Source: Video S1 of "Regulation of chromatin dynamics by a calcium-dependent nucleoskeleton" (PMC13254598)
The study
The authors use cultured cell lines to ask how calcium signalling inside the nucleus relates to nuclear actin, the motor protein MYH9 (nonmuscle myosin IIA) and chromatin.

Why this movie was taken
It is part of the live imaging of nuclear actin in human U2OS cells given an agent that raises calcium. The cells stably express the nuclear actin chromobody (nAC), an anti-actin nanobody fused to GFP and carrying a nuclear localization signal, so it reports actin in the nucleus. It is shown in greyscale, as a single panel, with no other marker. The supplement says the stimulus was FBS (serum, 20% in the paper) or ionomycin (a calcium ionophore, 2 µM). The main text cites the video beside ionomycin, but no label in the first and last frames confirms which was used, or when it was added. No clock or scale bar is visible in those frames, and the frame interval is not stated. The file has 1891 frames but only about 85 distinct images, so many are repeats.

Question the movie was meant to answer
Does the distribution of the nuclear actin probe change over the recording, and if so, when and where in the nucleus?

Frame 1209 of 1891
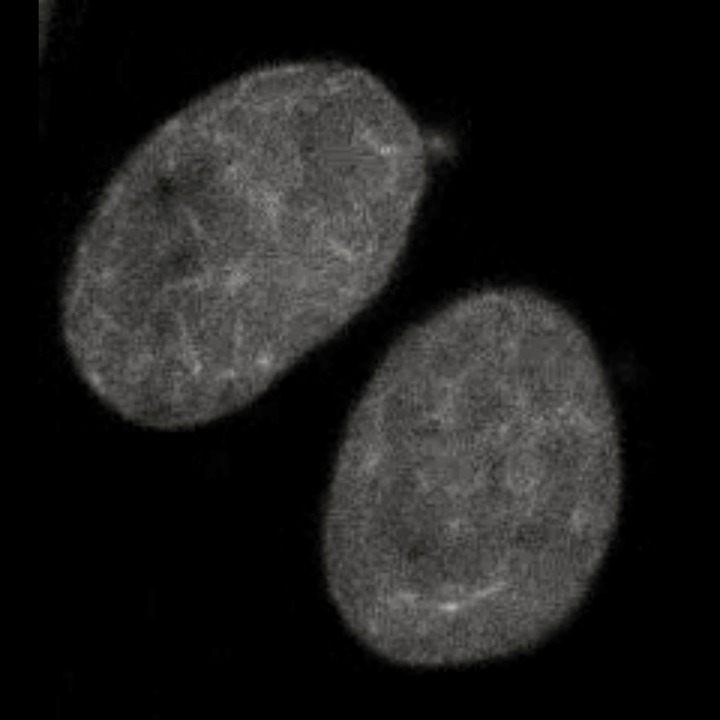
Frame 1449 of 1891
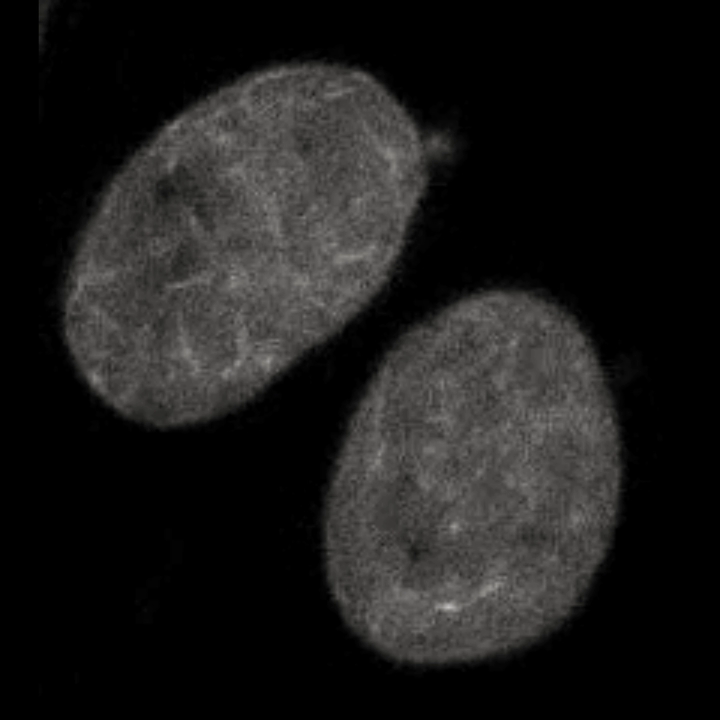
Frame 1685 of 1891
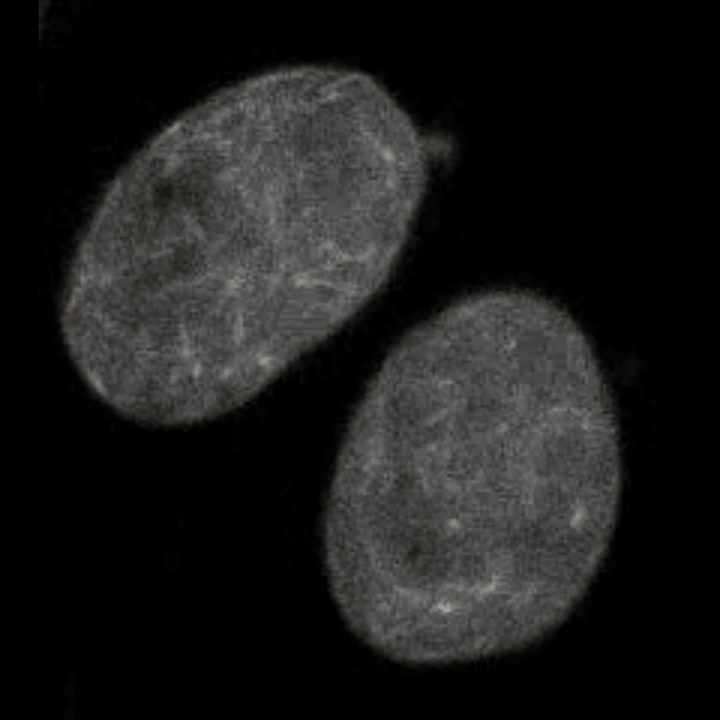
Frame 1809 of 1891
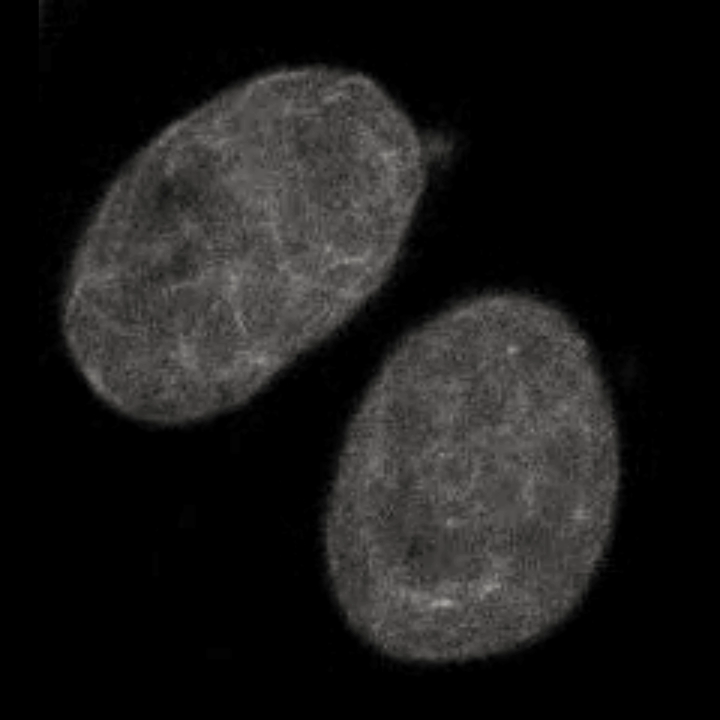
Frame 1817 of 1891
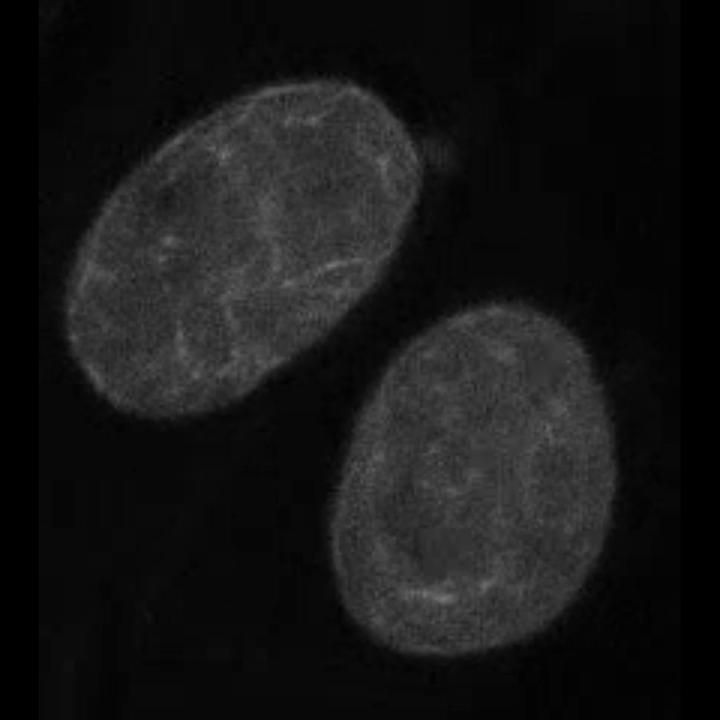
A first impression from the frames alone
Some lines may be wrinkles of the nuclear envelope lined with actin probe, not free filaments. Seen: the edge becomes outlined over a growing share of its length as the nucleus contracts. The flank line reaches the margin and, after 1817, opens briefly into a narrow loop of two strands near the envelope before looking single and bent. Inference: a shrinking nucleus has surplus envelope that could buckle inward. If probe or actin is enriched at the inner membrane, a fold would show as one line when closed and two when open, and would lengthen or bend as it deepens. This one mechanism would link contraction, rim and loop, and the notes do not consider it. Splaying and re-bundling of filaments remains possible.

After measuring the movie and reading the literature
Nuclear loop is not an open envelope wrinkle
Two cell nuclei shrink and gain a bright edge, but the one loop of lines seen near an edge is not dark inside, as an open fold of the nuclear envelope should be, so it is more likely two actin strands, though no marker tested this.

The idea that these lines are envelope wrinkles cannot be settled here: the movie has no envelope marker, cytosolic dye, z-stack or actin inhibitor. One part of it can be tested, the open loop, and that came out against it.

Two parts of the observation hold. Both nuclei (2 of 2) shrink, by 9.7% and 6.6% before frame 1817, and both gain a brighter edge, clearly in one. The edge is measured against the interior, so bleaching does not explain it, although it also sharpens, and focus or wall angle may contribute.

The loop occurs in 1 of 2 nuclei and its history needs correcting. Frame 1817 is a cut: background, gain and nuclear size all jump. Both strands are present in all 3 distinct images after it, and weaker signal lies nearby in three earlier averages. It does not open and close. The main piece of the line is detected inside the nucleus and, apart from one frame, keeps clear of the margin. No notch grows where they meet.

The probe is nuclear, so a fold admitting cytosol should be dark inside. In 3 of 3 late images the space between the strands matches neighbouring nucleoplasm (0.94-0.99 against 0.93-0.94). Simulated folds with bright walls at the observed spacing read 0.04-0.39, or 0.70-0.81 if they occupy only 30% of the section. A small dark spot in the same nucleus is resolved. An open fold is therefore unlikely, unless very shallow.

Several results do not favour filaments. Narrow simulated folds are not dark and would pass as one line. Line brightness fits either view. The flank line strengthens as the nucleus shrinks, as folding predicts. Only the far-margin streak is clearly present before any rim.

Filaments or bundles near the inner face of the envelope remain the best explanation, about 65%, with closed or shallow folds about 20%. This leans on published work: with this type of probe, filaments elongate from the inner nuclear membrane after an ionophore, and wrinkling with nuclear volume loss is also known. The paper's ionomycin panel shows outlined nuclei, its other panels show lines called filaments, and its model draws an envelope invagination without actin lining it. Its counting rule would not distinguish filaments from new folds. That leaves a fair control experiment, lamin with a cytosolic marker in 3D, rather than a finding.

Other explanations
R1. Open envelope fold making the loop: contradicted in 3 of 3 late images by the bright interior, unless it fills less than about 30% of the optical section. Also no growing dimple. About 5%.
R2. Closed narrow folds or shallow top/bottom grooves, one per strand. For: 9.7% area loss before the cut; the line rises with shrinkage; its integrated excess (roughly 3-6.5) lies within twice the fitted rim excess (median 5.2) less a narrow lumen, so brightness does not exclude it; wrinkles with nuclear volume loss are published. Against: no envelope marker; main piece first detected deep inside; no dimple. About 20%.
R3. Focal shift or change of wall angle. For: 20-80% edge width falls 12 to 8 px. Against: sharpening alone should not raise the edge of a uniformly filled nucleus above its interior. A likely contributor; about 5% as main cause.
R4. Chromatin compaction pushing probe into channels and to the edge. For: reticular texture and shrinkage in 2 of 2 nuclei. Against: thin strands up to 1.7x. About 5% for the flank strands; not tested for the diffuse mesh.

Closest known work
Nearest: PMC6872576 (opened): same type of probe, calcium ionophore A23187, NIH3T3; linear filaments elongate from the inner nuclear membrane from about 16 s and persist about 50 s. Same: peripheral actin after calcium. Differs: cell line, and no shrinkage in passages read. Left as new here: only an unproven question, whether some single lines in shrinking nuclei are closed folds.
PMC11549082 (opened): SUN2 and INF2 at the inner membrane are needed for calcium-triggered nuclear actin. No folds in passages read.
PMC12868199 (opened): perinuclear actin rim in HeLa within seconds of ionomycin; on the cytosolic side, which a nuclear-localised probe should report poorly.
PMC13650492 (opened): wrinkles seen with lamin B1, accompanying lower nuclear volume and area; reviews folding of surplus envelope. Same mechanism as proposed; different marker, cells, stimulus.
PMC6675784 (opened): electron microscopy of nuclear actin chromobody cells; saw no actin filaments in unstressed, UV or DMSO cells; no invagination result found.
PMC9243388 (abstract only): separates nucleoplasmic reticulum from simple folds.

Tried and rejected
Bleaching as cause of the rim: rejected, since it is measured against the interior. My first implant lacked bright walls; redone with them, which weakens the test for gaps of 10 px or less (up to 1.6, not dark) and keeps it for 20-26 px. Total line excess against twice rim excess: does not discriminate. The claim that interior lines precede the rim is narrowed to the far-margin streak; the flank line does not precede it. The lower bright spot is also early (13 SDs), but it is a spot. First rim fit failed with a code error, redone; blur and rim excess trade off, so values are rough. Ridge depths are noisy before 1209. The dent of 9.5-20 px at upper right is present from frame 1, near the bleb, away from the flank, and is deeper later (15-18 typical), so the outline does change shape there. Search for folds mistaken for nuclear actin: nothing direct.

